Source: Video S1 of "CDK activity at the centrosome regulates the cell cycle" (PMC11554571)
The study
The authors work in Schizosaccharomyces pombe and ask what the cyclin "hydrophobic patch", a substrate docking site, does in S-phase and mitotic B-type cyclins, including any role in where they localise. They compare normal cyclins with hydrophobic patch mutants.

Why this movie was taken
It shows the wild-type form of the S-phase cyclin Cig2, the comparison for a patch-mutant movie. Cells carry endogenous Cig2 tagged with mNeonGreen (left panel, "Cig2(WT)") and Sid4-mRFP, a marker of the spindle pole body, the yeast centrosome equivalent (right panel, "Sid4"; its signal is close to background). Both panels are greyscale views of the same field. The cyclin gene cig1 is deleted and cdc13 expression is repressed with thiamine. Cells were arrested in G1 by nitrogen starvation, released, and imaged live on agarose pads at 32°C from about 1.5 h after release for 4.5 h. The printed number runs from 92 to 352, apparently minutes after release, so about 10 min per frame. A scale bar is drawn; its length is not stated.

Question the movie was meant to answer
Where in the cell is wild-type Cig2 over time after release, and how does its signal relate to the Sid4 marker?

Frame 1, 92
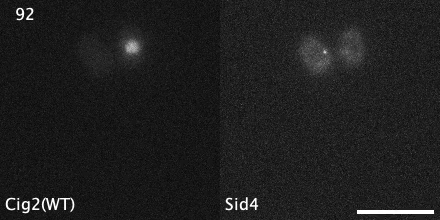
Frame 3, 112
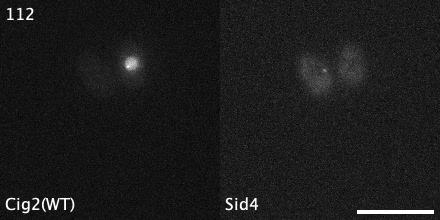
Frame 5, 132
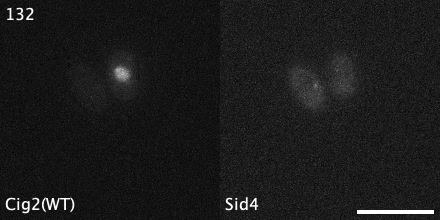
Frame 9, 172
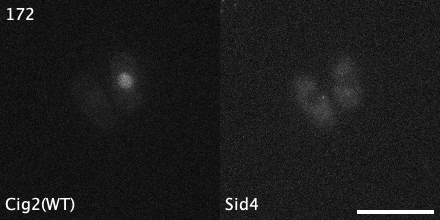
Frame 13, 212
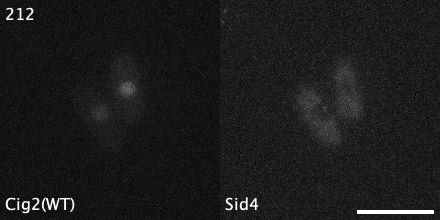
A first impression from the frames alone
The late cell grows well before making Cig2, and may be re-entering S phase from G2 rather than leaving G1 late. Seen: the neighbour is already at least as large as the first cell at 92 min and has almost no Cig2. It elongates visibly by 172 min, before a faint nuclear Cig2 haze appears at about 182 min. Growth therefore resumed without Cig2, which weakens my earlier idea that slow recovery from starvation caused the delay. Known: Cig2 is normally low in G2, and cells that lose Cdc13 can re-replicate through periodic S-phase cyclin. Guess: this cell may have escaped the G1 arrest or already passed S phase. It could have sat in G2 with Cig2 degraded, then started a new Cig2 wave once Cdc13 ran out. If so, the two cells show two different cell-cycle states, not one wave shifted in time. A simple late G1 exit remains possible.

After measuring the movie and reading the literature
Bigger yeast cell switches on Cig2 later
After starved fission yeast are refed with the mitotic cyclin gene shut off, one slightly bigger cell grows normally for about 90 minutes before it makes the S-phase cyclin Cig2, and one larger cell in the mutant movie does the same; this fits cells that had already copied their DNA, but no DNA was measured.

No DNA, replication or Cdc13 signal exists in these movies, and nothing is seen before 92 min. What cell-cycle state the late cell is in remains untested; what follows is seen unless marked as inference.

The observation holds. At 92 min the Cig2-poor neighbour is slightly larger than the Cig2-rich cell (5.8 vs 5.4 um, assuming a 10 um bar). The order survives three mask thresholds, but the gap is small. It elongates at least as fast as its neighbour (1.65 vs 1.43 um/h) while its nucleus stays only 4-7 grey levels above cytoplasm. Cig2 rises from 182 min, at 8.3 um. The first cell reads 115 in frame 1 by the same measure. Slow recovery of growth is therefore an unlikely cause.

In the patch-mutant movie, 2 of 2 small cells switch on Cig2 at 122 and 142 min, under 5 um, and the 1 measurable large cell at 232 min, at 9.5 um. Across both movies 3 of 3 early cells are small at onset or when first seen, and 2 of 2 usable late cells are large. Late G1 exit at a common size does not predict this. A further large cell at the frame edge could not be scored.

The paper's flow data fit a G2 start. Mutant small cells reach half-maximum Cig2 at 162-182 min, about when half their population leaves 1C; the wild-type late cell does so at 252 min, when almost none is 1C. About 15% are not 1C at release, and a small >2C peak appears in cig2+ at 4.5 h. The late cell also holds its Cig2 (97% after 50 min) where early cells drop to 60-65%, but that is one cell. The first cell re-raises Cig2 with no division seen, beyond neighbour glow.

Against this: onset itself falls while about 24% of the culture is still 1C; the 2C fraction shrinks in the cig2 deletion, so part of it divides or separates; no second rise occurs in the 2 small mutant cells; the mutant shows no >2C peak at 4.5 h; Sid4 brightness is suggestive only; and pad and culture timing may differ.

Inference: G2-like at release with endocycle entry about 60%, late G1 exit about 28%. Periodic S-phase cyclin driving endocycles after Cdc13 loss is known, and Cig2 is known to be low in later G2. I found no comment on such cells in the paper; Figs. S1 and S4 could not be read. What is left is a five-cell, size-resolved example, and a possible caution about pooling cells in Fig. 4F.

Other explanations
Simple late G1 exit (about 28%): fits low early Cig2, the slow 1C tail at onset, and possible pad delay. Against: normal growth, large size at onset, late half-maximum, sustained level (1 cell). Not excluded without DNA content.
S phase between release and 92 min, then a second wave (about 5%): the population is about 88% 1C at 1 h, and the first cell takes about 200 min from peak to re-rise.
Diploid, mating product or otherwise abnormal cell (about 6%): width is ordinary at 3.8-4.3 um; cannot be excluded for single cells.
Focus, bleaching, display or threshold artefact (about 1%): the neighbour is bright in the same frames, and size order survives thresholds.

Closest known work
Nearest: PMC2245919 (opened), a review stating that Cdc13 deletion gives multiple consecutive S phases reflecting periodic synthesis and inactivation of the S-phase cyclins. Same: the proposed mechanism. Differs: no single-cell Cig2 trace or nitrogen release in the passages read. Left as new: only single-cell Cig2 timing against size, in 2 late and 3 early cells.
PMC9457408 (opened): tagged endogenous Cig2 rises from G1 to a peak early in G2 and is low at mitosis. Same: low Cig2 in later G2. Differs: asynchronous cells with Cdc13.
PMC9820488 (opened): autophagy and Greatwall-Endosulfine mutants arrest mainly in G2 under nitrogen starvation. Differs: mutants, no Cig2.
PMC7063568 (opened): same arrest/release logic with Cdc13-HPM; no late Cig2 cells in passages read.
PMC12828573 (opened): Whi5 represses MBF targets in quiescence; a possible source of G1 timing variation, not this pattern.
PMC6279014 (opened): Boolean cell-cycle model; not this pattern.

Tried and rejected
Peak signal over the whole cell mask was contaminated by neighbour glow in the first cell, so the nucleus was restricted to the cell's central axis and the re-rise checked against mirror-point glow. The S2 edge cell was re-examined and left out because the bright nucleus at the edge cannot be assigned. The S2 late cell's lengths were used only where whole (102-132 min and about 192-292 min). My earlier use of that cell as support for a sustained wave is withdrawn: its maximum is the last frame. Nuclear size was not used because it scales with cell size. Sid4 brightness was moved to weak evidence. Ten literature searches found no report of size-inverted Cig2 onset.

